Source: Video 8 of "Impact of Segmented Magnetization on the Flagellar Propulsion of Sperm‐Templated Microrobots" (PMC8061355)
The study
The authors attach positively charged maghemite nanoparticles to bovine sperm cells, drive the coated cells with an external rotating magnetic field, and study how the location of the coating affects flagellar motion. A four-digit code gives coated (1) or bare (0) segments in the order head, midpiece, principal piece, distal end.

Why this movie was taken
It sets a free, motile sperm cell beside a microrobot with all four segments coated. Left panel, "0000 cell": living sperm without particles, moving by its own (ATP-driven) beat; the methods keep motile sperm in SP-TALP medium at 37 °C. Right panel, "1111 cell": sperm-templated microrobot; the methods suspend these in water and actuate them with coils (maximum 5 mT). Transmitted-light grey-scale images, no fluorescent marker. The paper does not name the dark objects in the frames individually. Scale bar 10 µm, printed in the right panel. Frame interval, playback speed and field frequency for this clip are not stated; the panels may not share one time base.

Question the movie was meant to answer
How do the body shape and movement of a fully coated, magnetically actuated sperm cell compare with those of a free sperm cell?

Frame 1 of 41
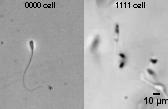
A bovine sperm cell carries its condensed nucleus in a flat head, mitochondria in the midpiece, and a long flagellum built around a 9+2 axoneme. In a living cell, axonemal dyneins burn ATP to slide neighbouring microtubule doublets; because the doublets are tethered, sliding becomes bending, and bends that travel toward the tip push the cell forward. The free cell shows this architecture: its flagellum leaves the head smoothly and curves through a broad bend toward its thin distal end, a shape consistent with a beat caught mid-cycle, though one frame cannot show motion.

The coated cell tests a different drive. Positively charged maghemite sticks to the negatively charged sperm surface, so a rotating field can apply torque wherever particles sit, and the flagellum acts as an elastic beam resisted by fluid drag. Dyneins probably contribute nothing here: sperm are reported to be immotile once the particles bind [PMC11630648].

Dense patches lie in a row joined by a faint strand, with the two darkest set at an angle around a short curved link. The row spans about 65 µm, close to one bovine sperm, so I read it as a single cell. The elongate patch at its upper end, about 12 µm long, is probably the head, because bare heads in the paper's companion clips look alike; the other two are then probably particle clusters on the tail.

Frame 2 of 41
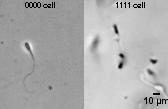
The free sperm is beating: dynein-driven sliding has put a new bend into the flagellum while the older one moves toward the tip. In the previous frame the proximal half ran fairly straight into one broad bend; now the proximal half curves the opposite way, and the older bend sits farther from the head along the tail. The head has swung through roughly 25°, the expected counter-rotation, since at this scale drag torques along the cell must balance. With no frame interval, I can't give a beat rate.

The coated cell moves too, but without a bend running along it. Its probable head turns darker and tilts about 15°, as a flat head would on turning edge-on, while the head and the end cluster both shift about 2 µm to the same side and the strand between them barely moves. Slight bowing would explain the shifts, but the darkening favours a bent body rolling about its long axis. Nearby dark objects stay still, ruling out drift of the whole field. Magnetic torque on the particles is the probable cause.

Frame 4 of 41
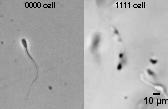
The free sperm is rolling about its long axis while it beats. Its flat, paddle-shaped head turned edge-on, narrowing and flashing bright, then showed a flat face again. Meanwhile the proximal flagellum looked nearly straight and the visible tail was shorter; in other bovine sperm the flagellum also looks almost straight at such a flash, because its bend points along the line of sight [PMC8113191]. This fits a half-turn, though rocking back to the same face is possible. The head also advanced about a quarter of its own length, so the beat is producing thrust; rolling probably comes from an out-of-plane, chiral component of the beat. The curvature reversal and head swing I noted earlier may therefore partly reflect roll, not in-plane bending alone.

The coated cell held still, then changed in one step: its probable head faded and shortened, the middle cluster rounded up, the end cluster shifted outward about 2 µm, and the curved link between them spread into a blurred oval, as if leaving focus. Neighbouring objects changed far less, so the focal plane did not move. This favours a bent body turning out of plane under magnetic torque over simple in-plane bowing.

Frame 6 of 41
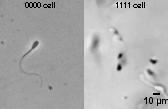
The free sperm completes a clear stroke of travelling-wave beating. A new bend, opposite in direction to the one ahead of it, forms just behind the neck, then moves to about a third of the way down the flagellum, while the older bend passes from mid-tail toward the tip. Dynein activity is probably switching between opposite sides of the axoneme and spreading tipward. The head swings about 60°, mostly as the new bend forms, but moves sideways with little forward gain. Its flat face stays visible, so this swing is mainly in-plane bending rather than roll. The printed scale bar would make this cell nearly 100 µm long, too long for a bovine sperm, so it probably applies only to the coated cell.

The coated cell keeps turning the same way, more slowly. Its rounded middle cluster lengthens and tilts about 20° further in the direction it has turned since the first frame, and the end cluster moves another micrometre outward, separating the two; the link between them stays blurred. Continued motion in one direction fits a bent body rolling steadily under magnetic torque better than rocking back and forth. No bend visibly travels along it.

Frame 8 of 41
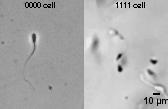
The free sperm couples its travelling bend to another roll of the head. The bend that lay a third of the way down the flagellum runs into the distal half as the head turns edge-on, narrowing and flashing bright; a fresh, opposite bend then rises just behind the neck as the head darkens again, still narrower than before. The flash again comes with a nearly straight proximal flagellum, but the bend farther down lies on the other side from the one at the first flash, so the roll is not obviously tied to one phase of the beat. Whether it is full rotation or rocking remains open. The head swings about 40° and advances more than half a head length, mainly while the bend travels tipward: this phase yields thrust where the previous stroke gave mostly sideways swing.

The coated cell goes on turning through both steps: its middle cluster lengthens, the end cluster moves about 2 µm farther out, and the two shift slightly in opposite sideways directions. Neighbouring objects move less. This continues the earlier slow turn, so magnetic torque is probably still rolling the bent body. No wave travels along it.

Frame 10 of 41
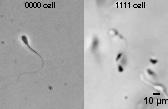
The free sperm carries one bend through most of a travelling wave. The bend rising behind the neck grows into a deep arc about a third of the way down the flagellum, then moves to mid-tail as the proximal flagellum straightens behind it, while the older, opposite bend is pushed toward the tip. The head first swings over 50° and slips sideways and slightly back, then turns back about 20° while sliding another half head length sideways, with only a small gain forward. Bend growth mostly yaws the head, and carrying the bend as far as mid-tail has not yet brought clear thrust. Dynein sliding has probably relaxed near the neck while continuing farther down. The head keeps its flat face even as the proximal flagellum straightens, so straightening alone is not a sign of roll.

The coated cell changes least here, but in the same sense as before: its end cluster turns about 10° and shifts under 1 µm, its middle cluster shifts about as far the other way, and the probable head stays pale with a bright tip. Each shift is small, but together they continue the earlier slow turn, so I take them as magnetic rolling. No wave runs along the body.

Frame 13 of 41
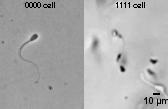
The free sperm turns its head edge-on again, then starts the next bend. The head flashes bright as the proximal flagellum straightens, and much of the distal tail fades at the same moment, so the tail has probably left the focal plane; this supports a three-dimensional beat. A bend then rises behind the neck and deepens about a third of the way down, while an older, opposite bend occupies the distal tail. After the last flash the new bend bulged to the other side. Dynein activity may be alternating between sides of the axoneme, or a half-turn may be reversing the projected side. The head advances nearly a head length before the bend deepens, then swings sideways and slips back.

The coated cell turns slowly, then faster: its end cluster moves almost 3 µm sideways, mostly in the last step, toward the side opposite to its first shift, and its probable head shortens and begins to darken. A thin arc now joins the head to the middle cluster, showing that the tail between them bows out to one side. Neighbouring objects stay still, so a bent body rolling under magnetic torque is likely; no travelling wave appears.

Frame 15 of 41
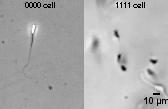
The free sperm finishes sending its deep bend down the tail and rolls as it does so. The bend moves from about a third of the way down the flagellum to mid-tail, then close to the tip, pushing the older, opposite bend off the end. Behind it the proximal flagellum straightens, so dynein-driven bending has probably relaxed there. The head swings back about 35–45°, mostly in the first half of the interval, and advances roughly a head length, linking late propagation with thrust. It turns edge-on and flashes only at the end, as the distal tail fades, probably leaving focus. Straightening therefore seems to accompany roll without being enough to cause it.

The coated cell's probable head darkens, becomes compact and steepens, while its strand fades and its end cluster shifts about 1–2 µm sideways. This is the second time the head has gone dark, as a flat head does when it turns edge-on; it looks shorter than at the first, about 10 µm against 14, so it is probably also tipped out of plane. Neighbours stay unchanged, favouring magnetic rolling of a bent body. No wave travels along it.

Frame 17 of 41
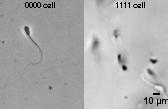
The free sperm starts its next stroke as it rolls back out of the edge-on view. A new bend, opposite to the one it just sent tipward, rises behind the neck and reaches mid-tail, crowding the older bend distally. Alternating bends fit dynein switching between sides of the axoneme. The head loses its flash and shows its broad face again, yet the distal bend seems to keep its side throughout, favouring rocking or a three-dimensional beat over a rigid half-turn. The head yaws about 35° in the first step, then barely turns, but slides sideways in both with almost no forward gain; propagation as far as mid-tail therefore does not guarantee thrust.

The coated cell turns on past its edge-on view: the probable head pales over two steps, while the middle cluster lengthens and swings about 20° through upright and the end cluster moves about 1 µm farther sideways. Both clusters continue the way they were already going, so the paling head need not mean that the body has turned back. Neighbours hold steady, so magnetic torque is probably rolling a bent body. No wave travels along it.

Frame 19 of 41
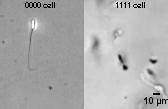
The free sperm sends a new bend nearly to its tip and swims forward as it does so. The bend that sat in mid-tail moves distally while an opposite one forms behind it; by the current frame one terminal hook remains, probably this newer bend, though its large jump makes identity uncertain. The head yaws about 25° overall, mostly early, advancing in both steps by roughly two-thirds of a head length. It narrows, then flashes edge-on. The flagellum looks straight and its visible part is shorter, so a bend may lie along the line of sight, as reported at such flashes in other bovine sperm [PMC8113191]. Flashes have come every four frames since frame 3, whereas the head has yawed to the same side about every seven, so the roll is not locked to one phase of the beat.

The coated cell's middle cluster lengthens and tilts about 15° into line with the end cluster, which shifts only about 1 µm. The probable head pales further, and its bright spot now lies on the opposite side from where it lay before the head last went dark; it has probably turned past edge-on to show a different aspect. Neighbours hold steady, so magnetic rolling of the bent body remains likely. No wave travels along it.

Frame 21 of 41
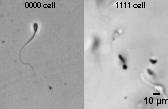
The free sperm launches a new bend and sends it past mid-tail as its head rolls out of the edge-on view. The bend first appears about a quarter of the way down the flagellum while the head yaws some 30–40° and is still narrow; it then broadens beyond mid-tail as the head swings back and turns dark and broad. The head nevertheless slips back about a third of a head length over the two steps, so early propagation again gives little net thrust.

This bend curves the same way as the departing hook, and an opposite distal bend appears without being seen to travel there. It may have been hidden edge-on during the flash.

The coated cell's middle cluster tilts slowly past its line with the end cluster, which rounds up, stops moving sideways and starts back toward the head by about 1 µm. The probable head stays pale with a bright spot. Neighbours stay still, so this is probably the same bent body still rolling, its tail end now at the far side of its swing; no wave runs along the body.

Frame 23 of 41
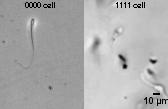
The free sperm sends another alternating bend tipward and swims forward as its head narrows toward edge-on. A new bend, opposite to the one already beyond mid-tail, reaches mid-tail and crowds that older bend distally; it then runs into the terminal hook, and the older bend is lost off the tip. The proximal flagellum swings about 45°, then straightens as dynein-driven bending probably relaxes there. The head gains roughly a third to half a head length over both steps, again tying late propagation to thrust.

Four frames after the last flash the head is narrow with a pale centre and a weak halo, but it does not flash fully, so this turn toward edge-on is incomplete. The hook now curves the other way. A half-turn would mirror the hook and could also explain the puzzling bend sides after the last flash, but opposite bends reaching the tip in alternation remain possible.

The coated cell's middle cluster tilts a few degrees further while its end cluster shifts less than 1 µm, now back toward the side it started from. This is probably slow rolling of the bent body under magnetic torque; no wave travels along it.

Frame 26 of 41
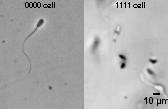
The free sperm sends a new bend to the tip while its head turns fully edge-on. As the old terminal hook fades, an opposite bend forms about a third of the way down, and a hook then stands at the tip on the other side; it is probably this bend, though it would have crossed much of the tail in one frame. No flat face appears in between, which favours alternating bends, probably dynein switching sides of the axoneme, over the half-turn I raised last time. The full flash comes six frames after the last one, not four, and the visible flagellum shrinks by about a quarter, so much of the tail has probably swung out of the focal plane. The head then shows its flat face as two opposite bends occupy the tail; the distal one again appears without being seen to travel. The head yaws about 30° and slides sideways most of a head length with little forward gain.

The coated cell's probable head and end cluster shift about 2 µm to the same side, while its middle cluster tilts roughly another 10° in place. Neighbours hold still, so magnetic rolling of a bent body is likely; no wave travels along it.

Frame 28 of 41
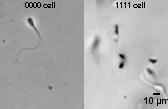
The free sperm carries two opposite bends tipward together, the clearest travelling wave in several strokes. A new bend rises just behind the neck and moves to nearly mid-tail, while the older one runs from mid-tail toward the tip, most of that distance in the first step, and pushes the previous distal bend off the end. The head keeps its broad face throughout, so roll is not needed to explain the change of bend side; this strengthens the case for dynein switching sides of the axoneme. The head yaws about 60–70°, mostly as the new bend forms, and slides sideways by most of a head length with little forward gain, again showing that propagation alone doesn't guarantee net thrust.

The coated cell returns to the posture it had in the first frame, 27 frames ago. Its probable head turns from pale to a dark, elongate bar, the middle and end clusters again stand at an angle around a curved link, and the end cluster shifts about 2 µm. A bent body rolled once through a full turn would do this, and the flat head would go dark twice on the way, as it has. Neighbours hold steady, so the rotating field is probably turning the cell. No bend travels along the body.

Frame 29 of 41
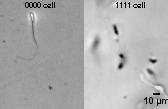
The free sperm sends its newest bend into the distal tail and drives forward as its head rolls edge-on. The bend from near mid-tail now makes one broad distal curve, and the older, opposite bend has gone off the tip. Behind it the proximal flagellum is nearly straight, so dynein-driven bending has probably relaxed there, with perhaps a shallow opposite curve beginning farther down. The head swings back about 25° and gains roughly two-thirds of a head length, again linking late propagation to thrust. The flash comes four frames after the last bright one, but that spacing has already failed once. The distal tail is fainter than the sharp proximal half, so it has probably left focus, as a three-dimensional beat would allow.

The coated cell begins its next turn with the change that opened the movie: its probable head darkens further and tilts about 15°, its end cluster shifts about 1 µm to the same side, and the middle cluster shortens almost in place while the curved link shows more clearly. Repeating the step in the same order supports rolling driven by the field over random jitter or bowing. Neighbours hold steady. No wave travels along it.

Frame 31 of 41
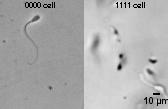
The free sperm starts a new stroke as its head rolls back out of the edge-on view. A slight bend appears just behind the neck in the first step, then deepens about a quarter of the way down, opposite to the older bend, which ends as a hook at the tip. Dynein sliding has probably switched to the other side of the axoneme. The head loses its flash, stays narrow for one frame, then shows its broad face. It gains little ground at first, then yaws about 55° and slips roughly a third of a head length both sideways and backward, so bend growth again brings yaw without thrust.

The coated cell's upper patch pales abruptly while its middle patch rounds up, its lowest shifts 1–2 µm outward and the curved link blurs; then it nearly holds. Neighbours keep their focus, and the middle and lowest patches stay sharp, so magnetic torque is probably rolling a bent body out of plane. That favours rolling over the bowing I left open last time. No wave travels along it.

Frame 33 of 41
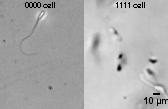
The free sperm carries one bend from near the neck into the distal tail and drives forward at the end. The bend deepens as it moves from about a quarter to roughly 40% of the way down, then opens into a broad distal curve, and the older terminal hook disappears off the tip. Behind it the proximal flagellum straightens, with a shallow opposite curve near mid-tail, so dynein-driven bending has probably relaxed there. The head first slips sideways about half a head length, then swings back some 20° and advances by more than half its length, flashing edge-on.

The last flash, four frames ago, accompanied a distal bend on the other side. This bend kept its side as it travelled through the flash, favouring alternating bends over a half-turn. Most flashes come four frames apart, while a beat takes about six or seven, so they are not simply one per half-beat.

The coated cell's middle cluster lengthens and tilts about 20° while its end cluster moves 1–2 µm outward, as both did 27 frames ago. Neighbours change little, so magnetic rolling of the bent body continues to be the likely reading; no wave travels along it.

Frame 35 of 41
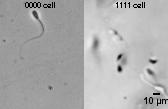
The free sperm launches a new stroke as its head rolls out of the edge-on view. A bend opposite to the distal one deepens about a third of the way down the flagellum, so dynein sliding has probably switched to the other side of the axoneme. The head advances slightly while still narrow, then yaws about 40° (60° overall), shows its broad face and slips sideways over half a head length, losing that gain. Bend growth again yields yaw, not thrust. This bend curves the same way as the shallow mid-tail curve seen last time but starts nearer the neck, so that curve was not simply its forerunner. The older distal curve opens and its end fades, probably because it left focus.

The coated cell keeps turning the same way: its middle cluster lengthens over both steps, its end cluster moves about 1–2 µm outward and rounds up, and the blurred link broadens, again as one cycle earlier. Continued motion in one direction favours rolling over rocking. One blurred neighbour also changes slightly, but the sharp ones do not. No wave travels along the body.

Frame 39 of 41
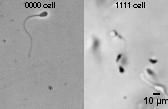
The free sperm completes one stroke and starts another, turning its head about 95° in the same direction throughout. The bend a third of the way down the flagellum deepens past mid-tail as the head advances, then reaches the end as the proximal flagellum straightens and the head flashes edge-on. An opposite bend already visible at mid-tail follows it and becomes the terminal hook, so the hook can change side by bend succession, probably dynein switching, without a half-turn. Another bend then rises behind the neck and deepens as the broad face returns. The head slides sideways and slips back by about two-thirds of its length, losing most of its advance, though the label partly hid it at its furthest point. Bend growth thus again costs thrust.

The coated cell's end cluster moves steadily sideways by about 3 µm and tilts, while its middle cluster shifts about 1 µm the opposite way and the probable head stays pale with a bright tip. Neighbours stay still, and the same slow phase came 27 frames earlier, so magnetic torque is probably rolling the bent body through a second turn. No wave travels along it.

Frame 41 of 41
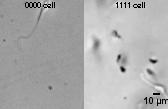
The free sperm carries two opposite bends down its tail in succession and drives forward. The deep bend behind the neck moves past mid-tail and then becomes a terminal hook, while the opposite bend following it deepens and reaches the distal half; the older distal bend has gone off the tip. Alternating dynein activity probably sets up this order. The head swings back about 40° in the first step and advances roughly a head length overall, though the label hides its final position. The straightening proximal flagellum and bright region around the head suggest another edge-on turn, but the face is obscured.

The coated cell's probable head darkens and shortens and its strand fades, while its end cluster tilts and shifts about 2 µm; neighbours hold still. The posture resembles frame 14, so the cell is about halfway through its second turn, probably driven by the rotating field.

Across the movie, the free cell propagates a new full wave about every six or seven frames, whereas the coated cell repeats one cycle of postures every 27 frames, turning as a bent body without a bend that can be followed along it. Their speeds cannot be compared without a shared time base and scale.

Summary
The free sperm powers itself. Axonemal dyneins, known from other work to burn ATP and slide microtubule doublets, probably act on alternate sides of the flagellum. Bends rise behind the neck, travel tipward and give way to opposite ones (frames 6, 10, 28, 33, 39); head yaw and tail curvature both repeat about every 6.5 frames, with curvature lagging toward the tip. Bend growth mostly yaws the head and slides it sideways, whereas advance usually comes late, as bends near the tip (15, 19, 23, 29, 41). Edge-on flashes show the head rolling or rocking. Despite repeated backslips, by frame 40 the cell has advanced about 60% of its own projected length.

The coated cell stays in place and repeats one cycle of postures every 27 frames: frames 28 and 29 match 1 and 2, and 41 resembles 14. Within a cycle its end cluster swings about 8 µm from side to side, its middle cluster about 5 µm, and its probable head goes dark twice (2–3, 14–15; again 28–29). This fits a bent body with a flat head making one full turn about its long axis, probably because the field applies torque to its particles. A splice is unlikely, since neighbours drift on without repeating.

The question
The movie answers partly. The free cell has a smooth, continuous flagellum carrying successive travelling bends, with yaw, roll and net advance (frames 1, 10, 21, 29, 40). The coated cell appears as dark patches joined by faint or curved links; it turns through a fixed cycle (1, 10, 21, 28) and ends each turn within 1–2 µm of where it began, no more than its neighbours drift. The postures and kinds of motion therefore differ clearly, but the drive is inferred: there is no field-off control. No bend can be followed along the coated body, though its parts move out of phase, so a rotating wave is not excluded, and sparse sampling could alias either panel. Without a shared time base and scale, beat rate, speed and amplitude cannot be compared. The upper end is probably the head, but this clip alone doesn't prove it.

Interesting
1. The coated cell's head darkens twice per 27-frame cycle. In a companion clip (0001 cell) a bare head likewise switches between a pale paddle and a dark, narrow bar, so the change probably reports a flat head turning, not particle load. Confidence is moderate to high that it rotates. Whether it turns in step with the field needs field frequency varied under fast imaging, with a field-off control.

2. A pale oval lies beside the middle and end clusters in frames 4–17 and 31–41. It grows out of the curved link seen in frames 1–3 and 28–29, so it is probably that link, out of focus. Confidence is moderate. Focal stacks and iron mapping on the same cell would show how much coating each part carries.

3. The free sperm's full flashes come four frames apart (3, 7, 11, 15, 19 and 25, 29, 33, 37), except for one gap of six, while a beat takes about 6.5, so they are not locked to the half-beat. Travelling bends keep their side through several flashes (7, 15, 33), which favours rocking, yet other bovine sperm are reported to roll continuously through 360° [PMC8113191], and holographic work leaves open that bull sperm alternate roll and counter-roll [PMC6023239]. Confidence is low to moderate. Fast three-dimensional tracking of head and flagellum could decide.

